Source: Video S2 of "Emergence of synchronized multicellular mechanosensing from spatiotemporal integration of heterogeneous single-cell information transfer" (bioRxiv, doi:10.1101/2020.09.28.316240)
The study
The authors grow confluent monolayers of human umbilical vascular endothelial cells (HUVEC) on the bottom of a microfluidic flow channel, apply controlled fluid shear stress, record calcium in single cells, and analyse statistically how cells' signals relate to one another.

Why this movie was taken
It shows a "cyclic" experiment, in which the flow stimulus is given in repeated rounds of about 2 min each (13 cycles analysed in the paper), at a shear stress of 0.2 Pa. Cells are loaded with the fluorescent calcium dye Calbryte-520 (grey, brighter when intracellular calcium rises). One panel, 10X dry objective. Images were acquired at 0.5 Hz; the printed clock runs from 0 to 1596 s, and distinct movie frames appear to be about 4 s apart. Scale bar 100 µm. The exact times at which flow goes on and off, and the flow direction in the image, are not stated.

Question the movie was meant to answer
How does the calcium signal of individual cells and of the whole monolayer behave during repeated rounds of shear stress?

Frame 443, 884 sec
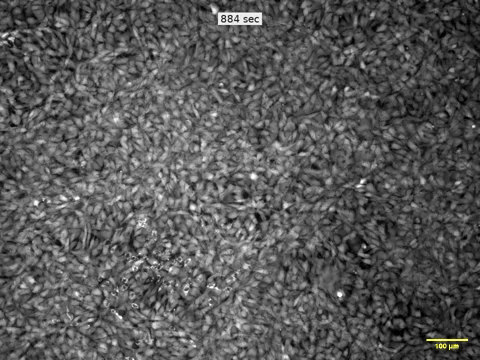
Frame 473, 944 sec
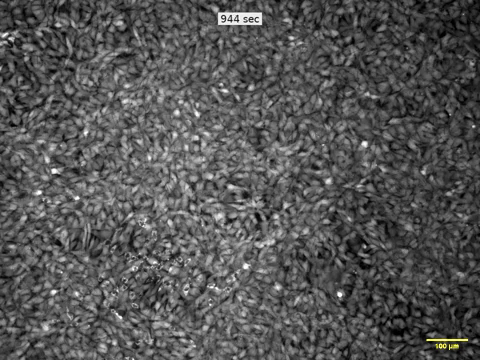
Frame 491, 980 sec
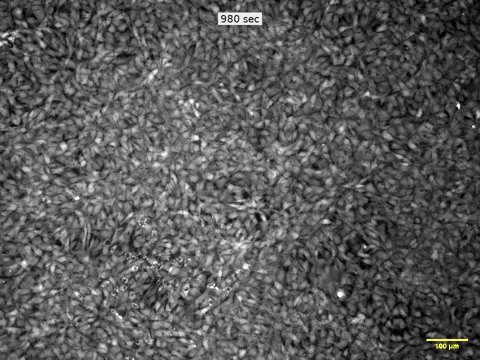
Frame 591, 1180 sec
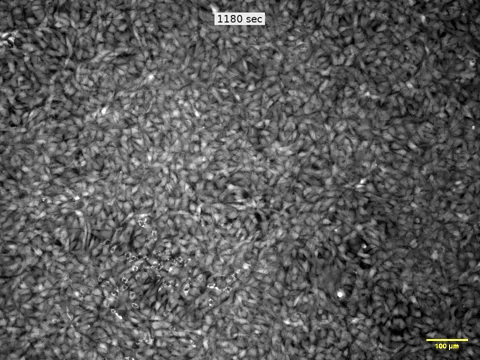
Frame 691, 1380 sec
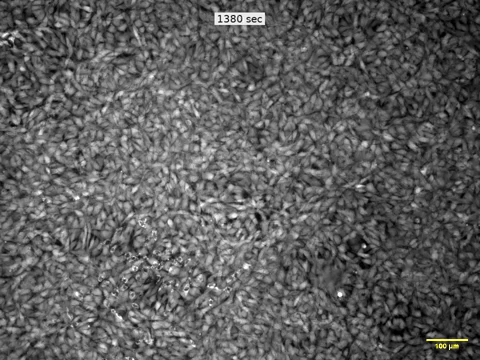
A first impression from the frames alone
A point-like cell stays bright from about 944 s, and diffuse patches recur around the same area. A small bright spot below centre is evident from about 944 s and in nearly all later sheets to the end. The notes report diffuse patches below centre near 968-980 s and again at 1312 s, and the sheet at 1504 s shows a diffuse brightening next to the spot. A stressed, dying or extruding cell that repeatedly leaks ATP could excite its neighbours, making a local pacemaker independent of flow. That the patches centre on the spot is my inference from position only.

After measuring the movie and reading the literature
Bright cell shows no drive on its neighbours
A small cell that looks permanently bright late in the movie had been flashing since about 100 s, and the diffuse patches beside it are two fixed neighbouring sites flashing on their own schedules, with no detected spread from the bright cell, although a weak or rare influence cannot be ruled out.

The question was whether a cell that turns permanently bright at about 944 s in a HUVEC monolayer repeatedly excites the cells around it. The direct tests, an ATP sensor, apyrase or a death dye, cannot be run on a movie; position and timing can.

The bright cell is real, but its history differs from the note. It is dim at time zero and gives nine separate pulses between 100 and 936 s, 68-136 s apart. Some later troughs are higher, and the pulses give way to a plateau. The display exaggerates this: near-saturated pixels are present in 12% of earlier frames and 78% of later ones. Its outline and position hardly change, so there is no visible sign of rounding, bursting or leaving. Its repeated pulsing makes debris unlikely.

None of the three named patches is centred on it. At 980, 1304 and 1500 s brightness rises by 30-40% at the patch and by nothing at the spot. The two later patches share a site about 36 um away; the earlier one is a second site farther left. Both had been pulsing since 140-180 s and kept about the same rate after the spot became steady. Their peaks do not follow spot peaks more closely than shifted times would (2 of 5 and 4 of 5 within a minute). Intervals near 200 s are typical of the 228 repeatedly pulsing sites.

The neighbourhood is not unusually active: ring counts are ordinary, and the late-to-early event ratio is 0.40 against a random median of 0.41. Some measurements lean the other way. Four events at 980-1036 s did arrive later farther out. One distant ring was unusually correlated early on. Event counts after early pulses were slightly high, 41 against 37.3. None is supported by nearer rings or other windows. Synthetic waves were clearly recovered in only two of five cases, so weak or rare influence is not excluded. In Video S1 none of seven bright objects had unusually active neighbours.

The simplest account is a field of separately pulsing cells in which a bright one and broad ones are neighbours. What makes them pulse, and whether flow matters, is untested. The paper shows heterogeneous single-cell responses under step flow in Fig 1C; its cyclic figures show population averages and scores. Unsynchronised HUVEC oscillations under histamine are already known. All that remains is descriptive: 96 of 944 pulsing sites settled at a quieter high level, which unclipped images would have to confirm.

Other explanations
1) Stressed or dying cell leaking ATP as pacemaker (about 6%). The decisive tests (ATP sensor, apyrase, death dye) cannot be run on this movie. For: (a) in a window at 980-1036 s, 4 events within 45 px do arrive later farther out (r = 0.93; a check, before injection) but n = 4, one of several windows; other windows gave -0.55 and -0.08; (b) ring 32-45 px before 940 s correlates with the spot above all 80 random centres (0.64, lag 28 s), but nearer rings are at percentiles 76-85 and after 940 s it is at 49; (c) 41 events within 60 s of early spot rises versus 37.3 for shifted times (87th percentile); (d) site B 4 of 5. Against: no centring, no event excess, no rate change; no rounding, fading or departure.
2) Debris or stuck particle (about 5%). For: compact, immobile, beside a line of granular texture. Against: repeated swings of about 100 grey levels at one place.
3) Flow-locked responses (about 5%). For: some spot intervals (128-136 s) are near 2 min. Against: site A intervals near 210 s; 6% of 228 sites have a median of 108-132 s. Not directly testable without flow times.
4) Other, including two coupled cells at a patch (about 4%). Display clipping and slow field brightening (78 to 96 grey levels) contribute to the steady look under any reading.

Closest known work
Nearest opened: PMC4873241 (passages). HUVEC under histamine; cells in capillary-like networks oscillate irregularly without apparent synchrony between neighbours. Same: HUVEC, neighbours out of step. Differs: histamine, no flow, and its monolayers did not oscillate. Left as new: only one monolayer under cyclic shear in which such pulsing is seen, a descriptive extension.
PMC9170162 (passages): arterial endothelium responds heterogeneously and activated cells propagate to neighbours. Differs: intact artery, agonists; propagation was not detected round this spot.
PMC2857883 (passages): scraped A549 monolayers release ATP and the response is removed by apyrase; the kind of mechanism the first reader proposed. Differs: epithelial cells, deliberate injury.
PMC3531288 (abstract opening only): mechanically evoked calcium waves in endothelial chains. I opened no paper on pulse-to-plateau change under cyclic shear.

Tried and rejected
Ring cross-correlation with 80 random centres: one far ring high early only. Its own injected wave was only modestly recovered, so it is a weak test.
Event density: ordinary. Circular-shift counts: not significant.
Positive control for density and delay: five synthetic outward waves at the spot raised late events within 40 px only from 33 to 44 (63rd to 82nd percentile). Radius-time r was 0.94, 0.90, 0.95 in three waves and -0.05, 0.11 in two; the first of the three windows already had r = 0.93 without injection, so clear recovery was 2 of 5. At a second site it was 2 of 5, one of them (0.83) already 0.84 before injection. Random windows with 5 or more events exceed 0.9 in 0.9% of 763. The delay and density tests therefore have limited power; the off-centre position and unchanged site rates carry the conclusion.
A first pulse-to-plateau count gave 0 because its criteria excluded the spot itself; replaced by a check. A first S1 test used too low a brightness threshold; replaced by a check. Frame-difference spikes every 300 s look like video keyframes (inference). Events fall from 310 to 108 per 100 s over the movie, possibly partly clipping; not pursued.

